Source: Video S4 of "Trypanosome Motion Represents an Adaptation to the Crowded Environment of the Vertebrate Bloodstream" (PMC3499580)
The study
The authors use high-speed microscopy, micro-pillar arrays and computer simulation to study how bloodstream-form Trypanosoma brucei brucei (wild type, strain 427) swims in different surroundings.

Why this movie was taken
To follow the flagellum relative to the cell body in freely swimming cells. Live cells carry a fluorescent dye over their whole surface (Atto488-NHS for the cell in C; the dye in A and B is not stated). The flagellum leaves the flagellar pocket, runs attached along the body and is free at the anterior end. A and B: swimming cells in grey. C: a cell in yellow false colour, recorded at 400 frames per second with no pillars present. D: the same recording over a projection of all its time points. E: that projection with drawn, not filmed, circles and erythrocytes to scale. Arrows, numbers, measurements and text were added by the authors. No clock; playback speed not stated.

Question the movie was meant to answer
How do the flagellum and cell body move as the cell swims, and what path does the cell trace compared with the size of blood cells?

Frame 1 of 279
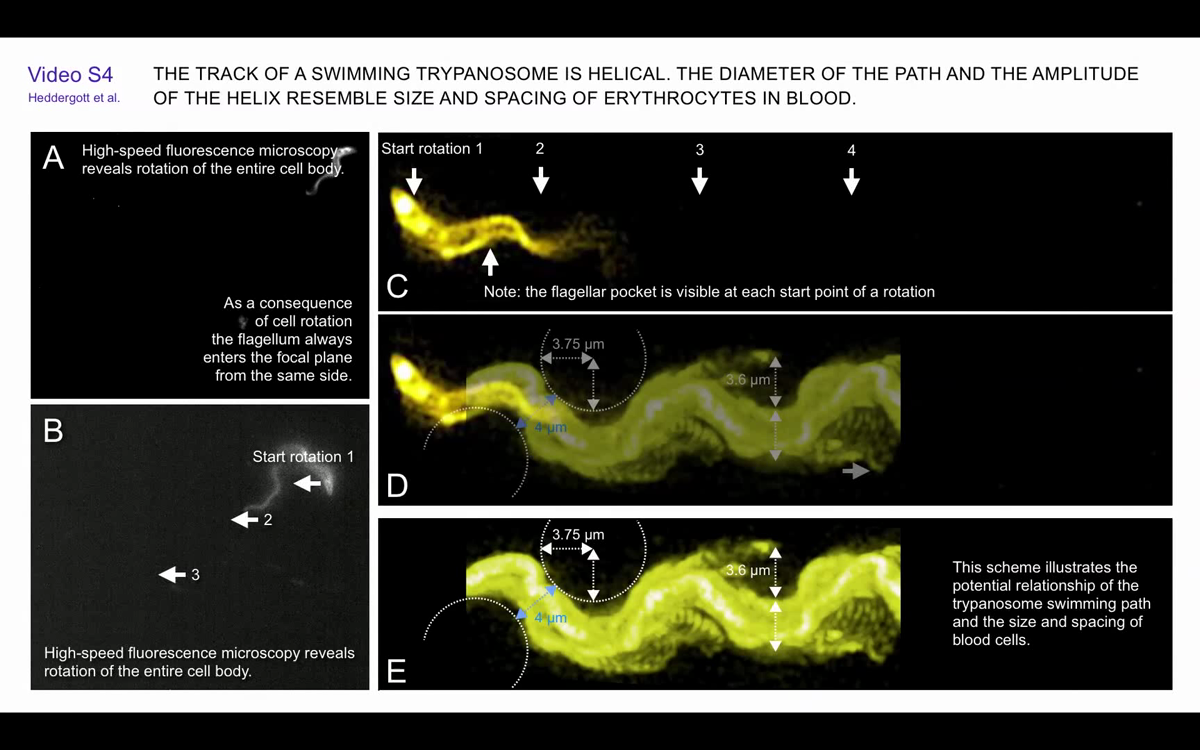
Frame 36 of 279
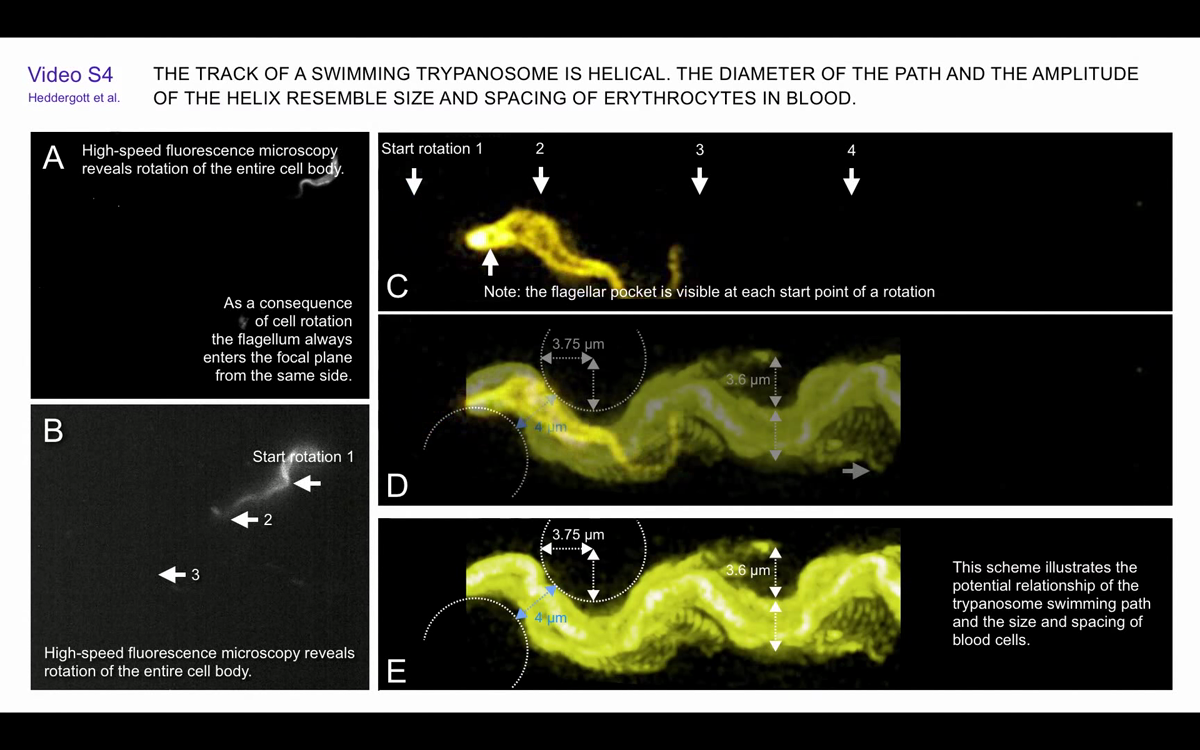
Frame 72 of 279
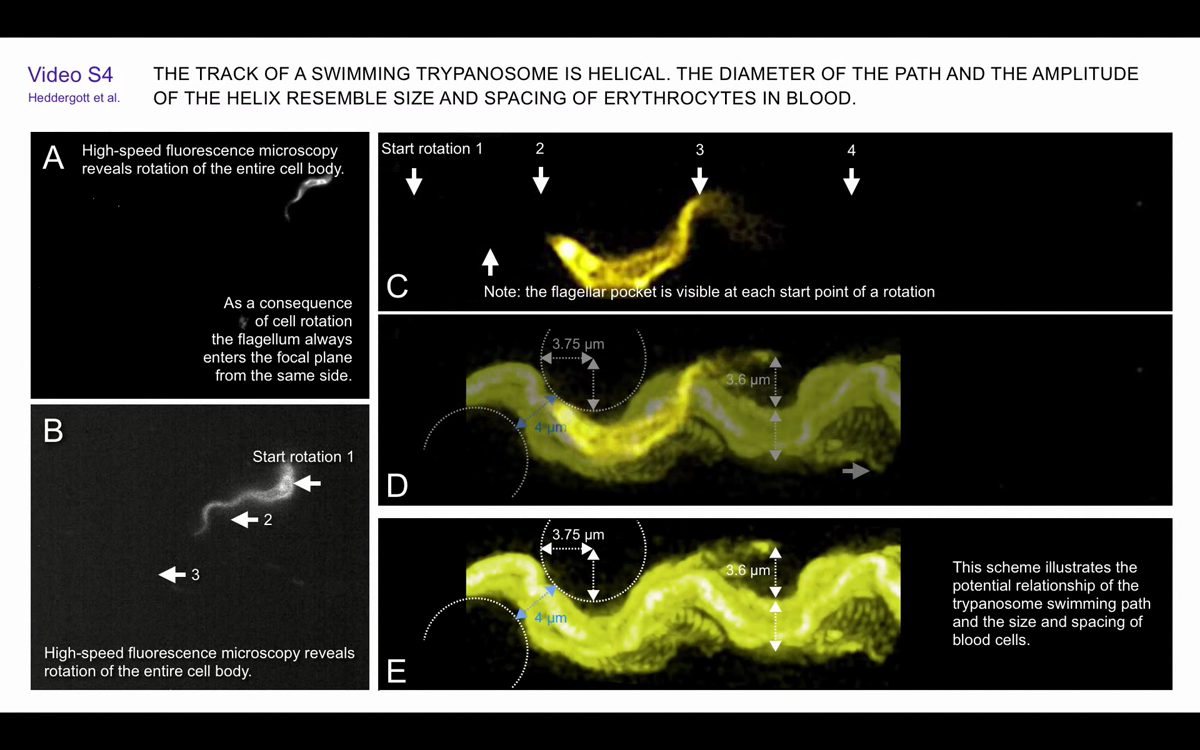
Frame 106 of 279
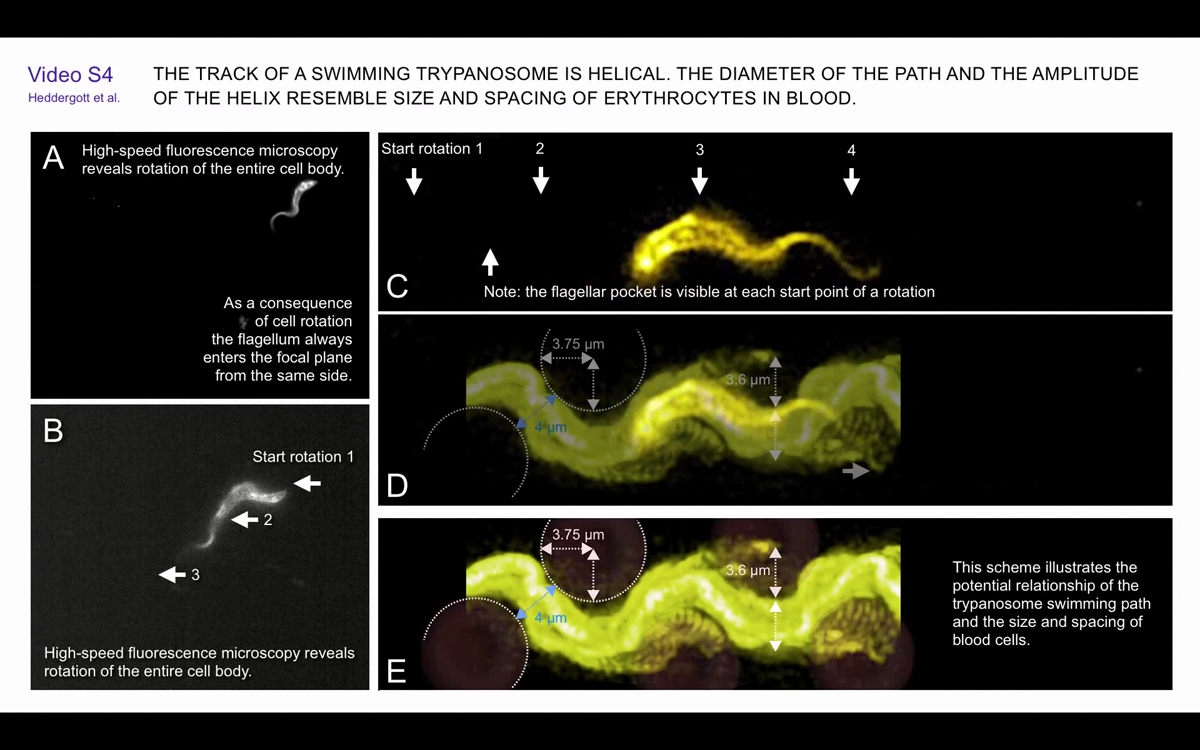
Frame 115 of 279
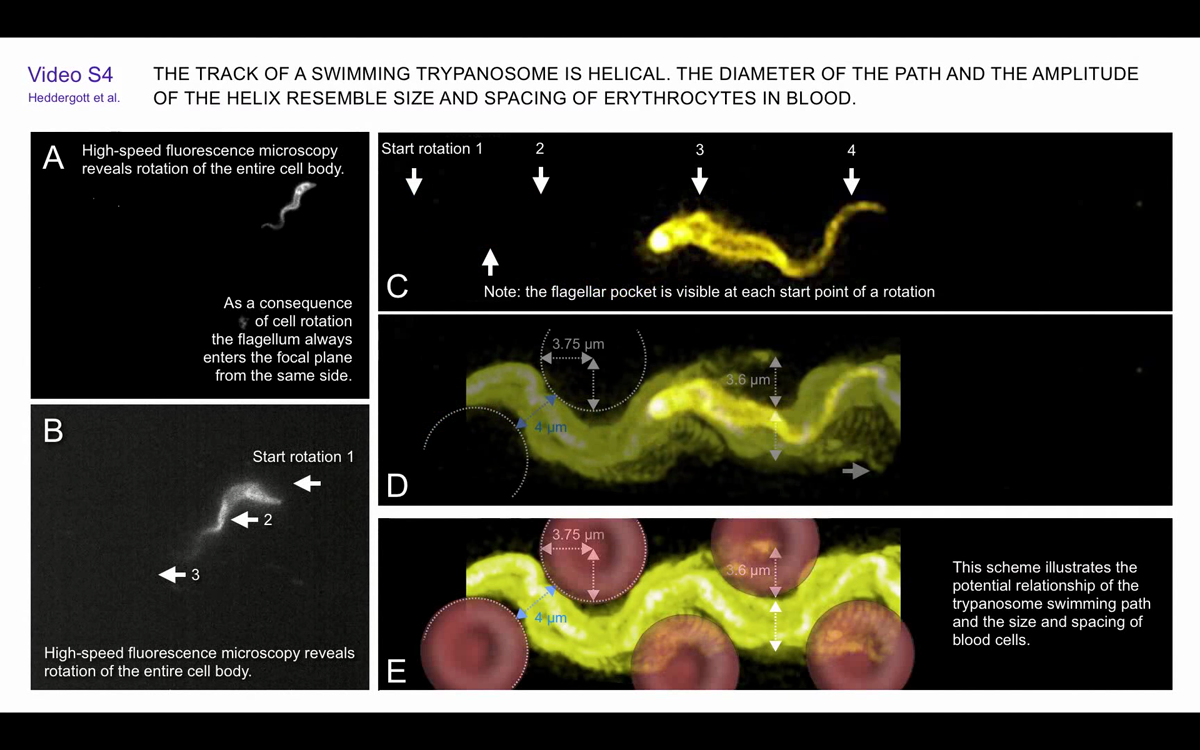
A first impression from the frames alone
Large body bends stay almost fixed in space, so the parasite threads a nearly non-slipping corkscrew although no obstacles are present. Frames: the crests near marks 3 and 4 hold their place while the posterior runs up to, through and past them, and full bends are shed at the rear (by about frames 106 and 163). Flagellar bends run rearward over the same stretches. Established: a helix turning in a simple viscous fluid normally advances much less than one pitch per turn. Inference: the body may not be the propelling screw. The anterior flagellum may pull while a flexible body follows the curve already laid down, or rotation rate and body pitch may be matched in some other way, or the medium may resist sideways motion unusually strongly. Near-zero slip in pillar-free medium would bear on why this cell does well among obstacles.

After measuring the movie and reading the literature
Trypanosome's rear body retraces its own corkscrew track
In two of five forward-swimming trypanosomes measured, the bends of the rear part of the body stayed almost still relative to the surroundings while the body slid through them, although the whip at the front sent fast waves backwards.

First, what speaks against a general claim. Five forward-swimming cells were measured, and only two show near-zero slip by every method. In S5A and S6B the gradient estimate puts rear-body bends drifting forward at 0.34 to 0.76 of swimming speed; S8 gives about zero by gradient but -0.5 by track fit. A depth test in S10 did not show a fixed pattern. The low-viscosity cell hardly advances and is no control. Cause was not tested.

A swimming trypanosome carries its beating flagellum in front and a thick body behind. The first reader noticed that large body bends stay put while the cell moves through them. I measured lateral body position along the swimming axis in every distinct image of panel C. Small bends start at the flagellar tip, run rearward, slow down, and merge into bends fixed in the laboratory frame. In the posterior 40% the pattern moves at 0.02 and -0.02 of swimming speed; towards the tip it runs rearward at about twice swimming speed. Crest tracking gives a small forward drift (0.12) and stronger smoothing a small rearward one (-0.12, -0.08), so slip is below about a quarter, not exactly zero. Imposed drifts were recovered and a background speck stayed still. A second cell, in Video S10, gives +0.05 to +0.14.

What could it mean? Local-drag theory for a slender helix of the measured pitch and radius puts these two cells between two simple machines. A rigid towed helix would carry its bends forward at about 0.6 of swimming speed; a body that was itself the driving screw would throw them back at nearly three times swimming speed. This agrees with the reader's inference that the body is not the propelling screw alone. In the two steady cells a rigid towed body also fails, but S5A and S6B could be towed. Matched thrust and rotation, a flexible following body, chance, or extra resistance from polymer or walls all remain open; the medium of this recording was not found.

The source paper plots the fact without naming it: Fig. 3B is the sharp time projection of this very recording, and the caption says the trail forms without pillars and reflects cell shape and mode of motility. What is left as new is the number and its change along the body. Published speed and rotation rate imply about 10 um per turn, near my 11.5 um. Papers were read by passages, so absence is provisional. Raw three-dimensional midlines from many cells, with and without polymer, would decide it.

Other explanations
1. Chance match: slip varies from cell to cell and happens to be small in two. For: only 2 of 5, and S5A, S6B and S8 differ. Against: two cells near zero, stable over both halves of each record. About 30%.
2. Polymer network or nearby walls raise sideways resistance; at drag ratio 20 both simple machines approach zero slip (+0.07, -0.15). For: the paper invokes quasi-rigid methylcellulose networks and about 10 um high slides. Against: published simulations in a simple fluid match beats per rotation and swimming pattern, though their slip was not found in the passages read. The medium for panel C was not found, so this is untested. S5A and S6B were at blood viscosity yet drift forward by the gradient. About 20%.
3. Projection, short window or camera re-centring. Against: fixed speck, recovered imposed slips, two cells in different directions. For: the window covers only about half a wavelength, and my depth test in S10 came out against a fixed depth pattern (best -0.80, R2 0.50, R2 at zero 0.10), probably because passing ripples dominate. About 5%.

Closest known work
Nearest: PMC3499580 (opened, source): the same track plotted in Figs 3B and 3C and credited to cell shape without pillars. Left as new: only the number, i.e. how far the bends drift relative to advance, and that it is near zero at the rear and strongly rearward at the front.
PMC12136433 (opened by passages): 27.6 um/s and 2.7 Hz, implying about 10 um per turn (my division), close to my 11.5 um; credits the helical trajectory to a bent body; no slip found.
PMC4288712 (opened by passages): simulation in simple fluid with helical trajectory and beats per rotation matching experiment; smaller path pitch when the flagellar turn is shifted; no slip found.
PMC5308837 (opened by passages): chirality sets path pitch and radius in the insect form; concerns directionality.
PMC4752354 and PMC5570225 (opened by passages): helical or corkscrew motion described; no slip found.
PMC3116898 (not opened; search result only): cell straightness and directionality.
Track-following worms and no-slip spirochetes in gels are leads from memory; one search listed no paper measuring that.

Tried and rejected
Camera re-centring on the cell: rejected, fixed speck. Duplicated frames: removed. Body rigid and simply carried forward: rejected, R2 about 0.02 in the moving frame against 0.93 in the lab frame. Whole body stationary: rejected, bends move rearward ahead of about 40% of length. Depth pattern from S10 brightness: came out against a fixed pattern, probably ripple-dominated. S6A against S6B as a viscosity comparison: too irregular to use. Pairwise shift matching in panel C: median shift -4 to +4 px but wide spread, up to an interquartile range of -23.5 to +8.5 at lag 20.

